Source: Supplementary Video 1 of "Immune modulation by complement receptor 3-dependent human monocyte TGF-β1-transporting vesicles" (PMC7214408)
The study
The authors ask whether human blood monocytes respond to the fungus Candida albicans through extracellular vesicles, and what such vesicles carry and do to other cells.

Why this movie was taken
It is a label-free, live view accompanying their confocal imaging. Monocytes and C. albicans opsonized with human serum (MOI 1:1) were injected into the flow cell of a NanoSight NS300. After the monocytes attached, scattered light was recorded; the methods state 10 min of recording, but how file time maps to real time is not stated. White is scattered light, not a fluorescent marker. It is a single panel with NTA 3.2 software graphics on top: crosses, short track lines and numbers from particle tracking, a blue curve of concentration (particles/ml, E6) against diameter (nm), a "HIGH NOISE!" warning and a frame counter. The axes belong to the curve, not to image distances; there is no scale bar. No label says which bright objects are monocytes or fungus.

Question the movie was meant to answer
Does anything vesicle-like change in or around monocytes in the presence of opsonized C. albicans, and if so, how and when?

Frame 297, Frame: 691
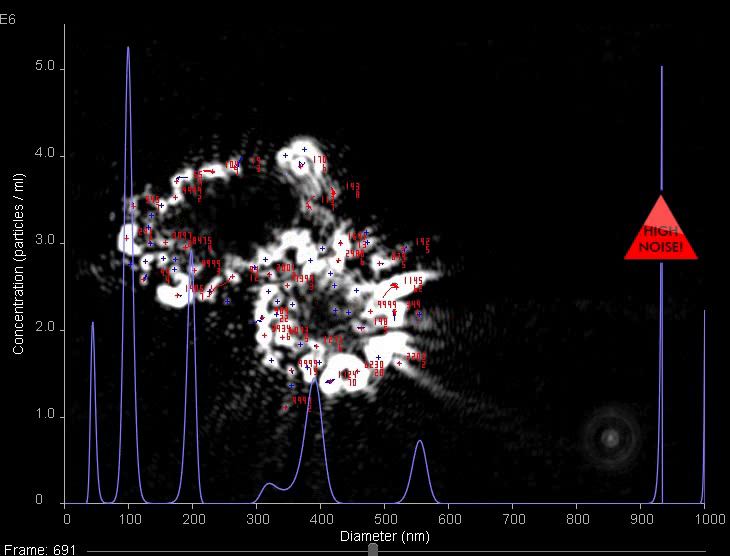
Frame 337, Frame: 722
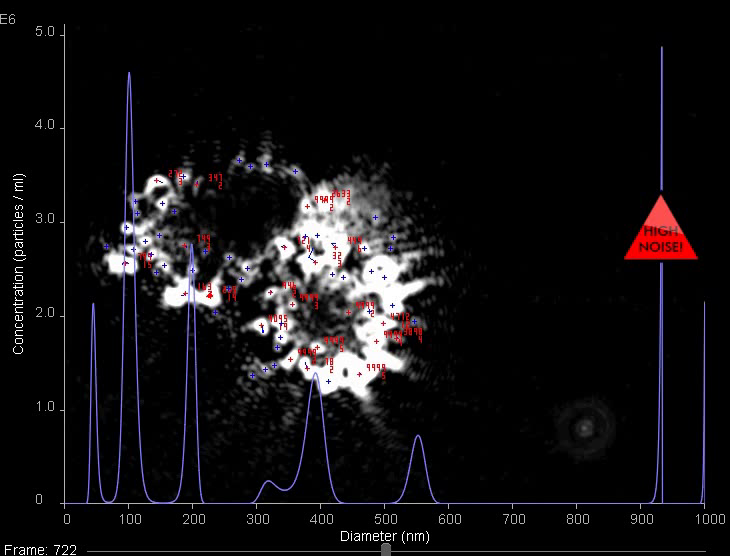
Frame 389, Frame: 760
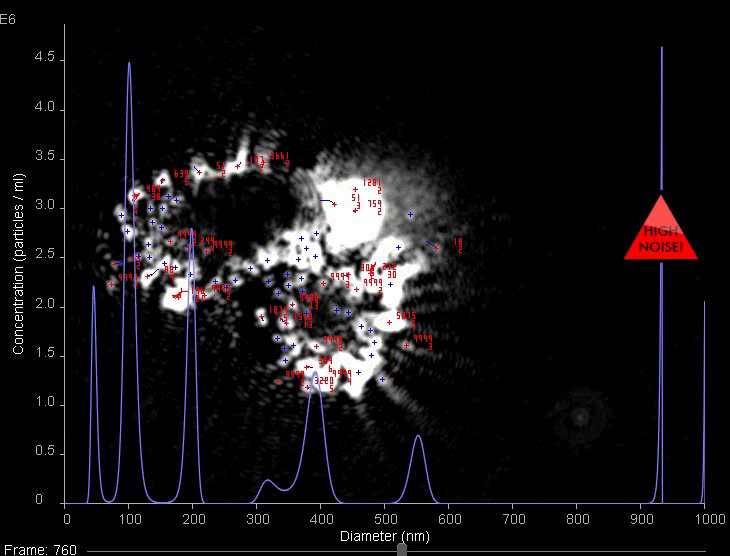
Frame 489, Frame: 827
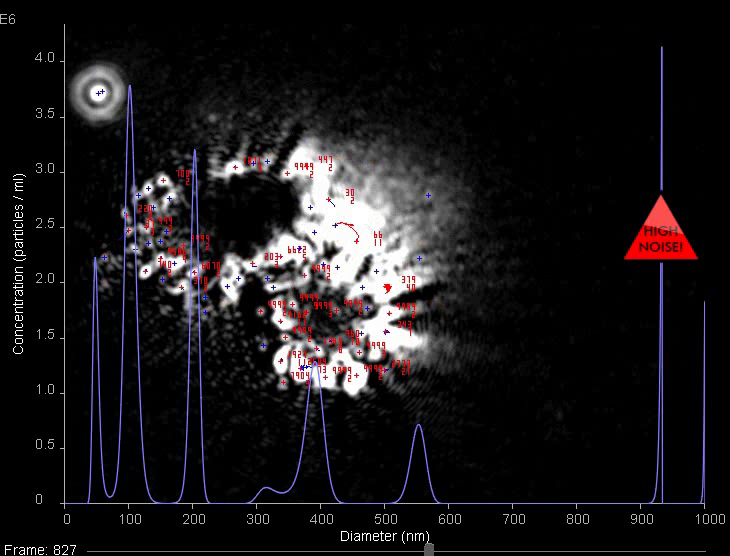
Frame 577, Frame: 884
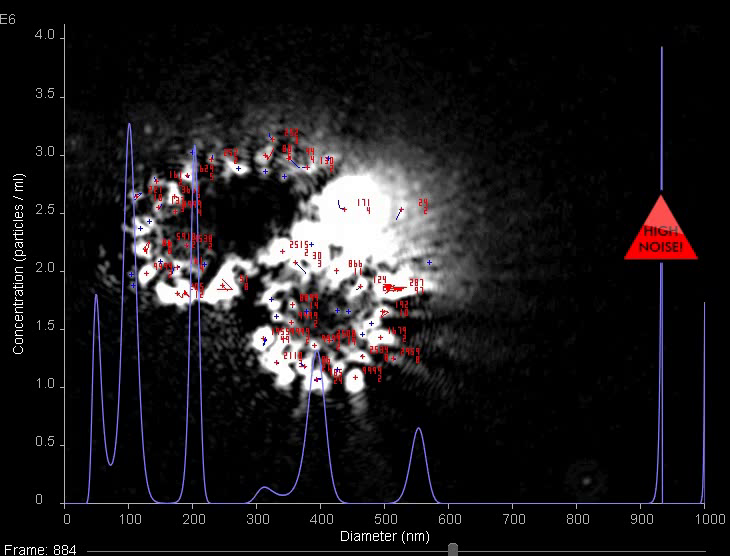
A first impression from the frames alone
One slow, one-sided pulse of haze, largely independent of the fast bulge, with particles resolving only as it thins. Seen: the medium is nearly empty until clock 691. By 722 a haze sits outside the contact. It widens smoothly, peaks near 1150-1165, then fades, first near the flank. The bulge fills and empties many times meanwhile (for example nearly empty at 1355, refilled by 1376) without matching swings in the haze. Small tracked spots become distinguishable inside it mainly during the fade (1263-1355). Known: stimulated phagocytes release vesicles, and most would be too small to resolve individually at high density. Inference: a single burst of many small scatterers followed by dilution predicts this order of crowded haze first and countable particles later. A defocused body passing through the illuminated layer could give the same rise and fall.

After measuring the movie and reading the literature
A spreading cloud beside one monocyte-fungus contact
In the paper's only movie, one pair of touching bodies (probably at least one monocyte) is joined within about 20 seconds by a spreading cloud of moving, mostly unresolvable light-scattering material that then partly fades; whether it is vesicles or leaked cell contents was not tested and cannot be told.

The decisive tests cannot be run: the paper has one movie, with no vesicle marker, no dye for leaking cells and no control. Everything here concerns one event in one pair of unlabelled bodies.

Until clock ~690 the medium beside them is black. At frames 316-325 the contact flank swells to saturation and a haze emerges, shortly after a bright object appears at the upper flank. Haze boxes are unsaturated, the bodies shift little and the lower body's brightness does not follow, so gain, focus or drift are poor explanations.

The first reader's rise and fall holds. Haze farther out comes later: in 4 of 4 bands far haze half-rises 4.5-7.4 s and peaks 1.6-3.9 s after near haze, every interval excluding zero. Texture renews largely in 75 ms while the lower body keeps its pattern. Together these favour many moving scatterers travelling outward over stray light or one blurred body.

Several parts are weaker than stated. It is not a clean pulse: 29-52% remains at the end and the upper-left haze is still rising. One-sidedness may be partly shadow. Independence from the bulge is half right: fast swings reach near haze at zero lag, perhaps glare, but not farther out, and the slow envelope is shared. Speckle at matched brightness is mixed, so 'particles resolve as it thins' is little evidence for vesicles.

A single instant burst is disfavoured, since near and far haze brighten together for ~17 s, but the length of supply depends on assumed geometry. Fronts are closer to linear than square-root in time.

One comparison bears on identity. All 24 fits prefer a spreading coefficient of 300-3000 px2/s; two free particles give ~160-270. The haze is either mostly smaller than those or carried by flow. Against this: only two short tracks, a discarded third near 1000, a fixed-profile model that fits as well, a mid-far fluctuation lag of the wrong sign, and no usable flow measurement.

The paper says only that the video confirms fast release. Figs. 1-2 and Supplementary Fig. 1 do not show this experiment. Leakage is about as likely as regulated vesicle release: C. albicans can cause lytic macrophage death, and dying cells lose soluble proteins. Seconds assume a 60 s capture.

Verdict: a probably transported cloud in 1 of 1 event; source cell, cause and cargo untested.

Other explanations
1. Regulated vesicle release (authors' reading), ~30%. For: ~10x more EVs from infected monocytes (Fig. 2), one-sided CD63 mass at 20 min (Fig. 1c). Against: no marker here; spread faster than 2 tracked free particles, though small vesicles or flow would meet this.

2. Leakage from a failing membrane (fungal or laser damage), ~30%. For: abrupt onset with a saturated bulge, fast mostly unresolved material; C. albicans causes lytic macrophage death; pyroptotic cells lose soluble proteins of all sizes. Against: no dye; both body outlines persist to the end; soluble protein alone may scatter too weakly (inference).

3. Stray light or blooming from the saturated bulge, ~10% as whole cause. For: zero-lag coupling to near haze, near-separable brightness. Against: delay in 4 of 4 bands. Probably adds to near haze.

4. Defocused body crossing the light sheet, ~5%. Against: rapid texture renewal, outward delay. A loose moving aggregate is not excluded.

5. Dispersal of a particle or aggregate, ~5%. For: bright object at the upper flank at frames 292-313, just before onset, 1 coincidence. Against: haze keeps growing ~18 s.

6. Laser-driven convection, ~5% as whole cause; known in NTA. For: near-linear front. May carry the plume; flow was not measurable.

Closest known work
NEAREST: PMC7214408, the source paper (opened). Same movie, same claim of fast release. What is left as new is only the kinetics of 1 event: outward delay, spreading faster than free particles, incomplete fade, and the point that leakage was not excluded.

Others opened by keyword: PMC8822622, related monocyte vesicles by confocal and NTA of isolates, no live plume in the passages read. PMC5233719, monocyte DNA traps with C. albicans within hours, dye-based. PMC6928112, neutrophil EVs via CR3, bulk after 30 min. PMC10611922, pyroptotic cells lose soluble protein but keep organelles. PMC4888881, live single-cell inflammasome and macrophage death with C. albicans, over hours. PMC8478152, laser convection in NTA.
Not opened: PMC6106084, PMC4072798 (C. albicans pyroptosis), PMC10897202 (EV and NET release in vivo in real time).

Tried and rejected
Square-root-of-time front: linear fits better. Instant burst: disfavoured, not excluded (poorer 1D short-source fits). Stage drift, haze saturation, repeated frames as cause: rejected. My earlier statement that release lasted from ~720 to ~1160-1180: withdrawn as a firm number, since it depends on geometry. Angular sectors as proof of late haze above the body: withdrawn, contaminated. Coarser particles in the fade: mixed. PIV: uninformative. Lower-right ring as flow tracer: confined, MSD ~4.6 px2, useless. Third free ring track: jumps. Separability: does not decide. Drift script failed once. Ten searches found no matching plume.

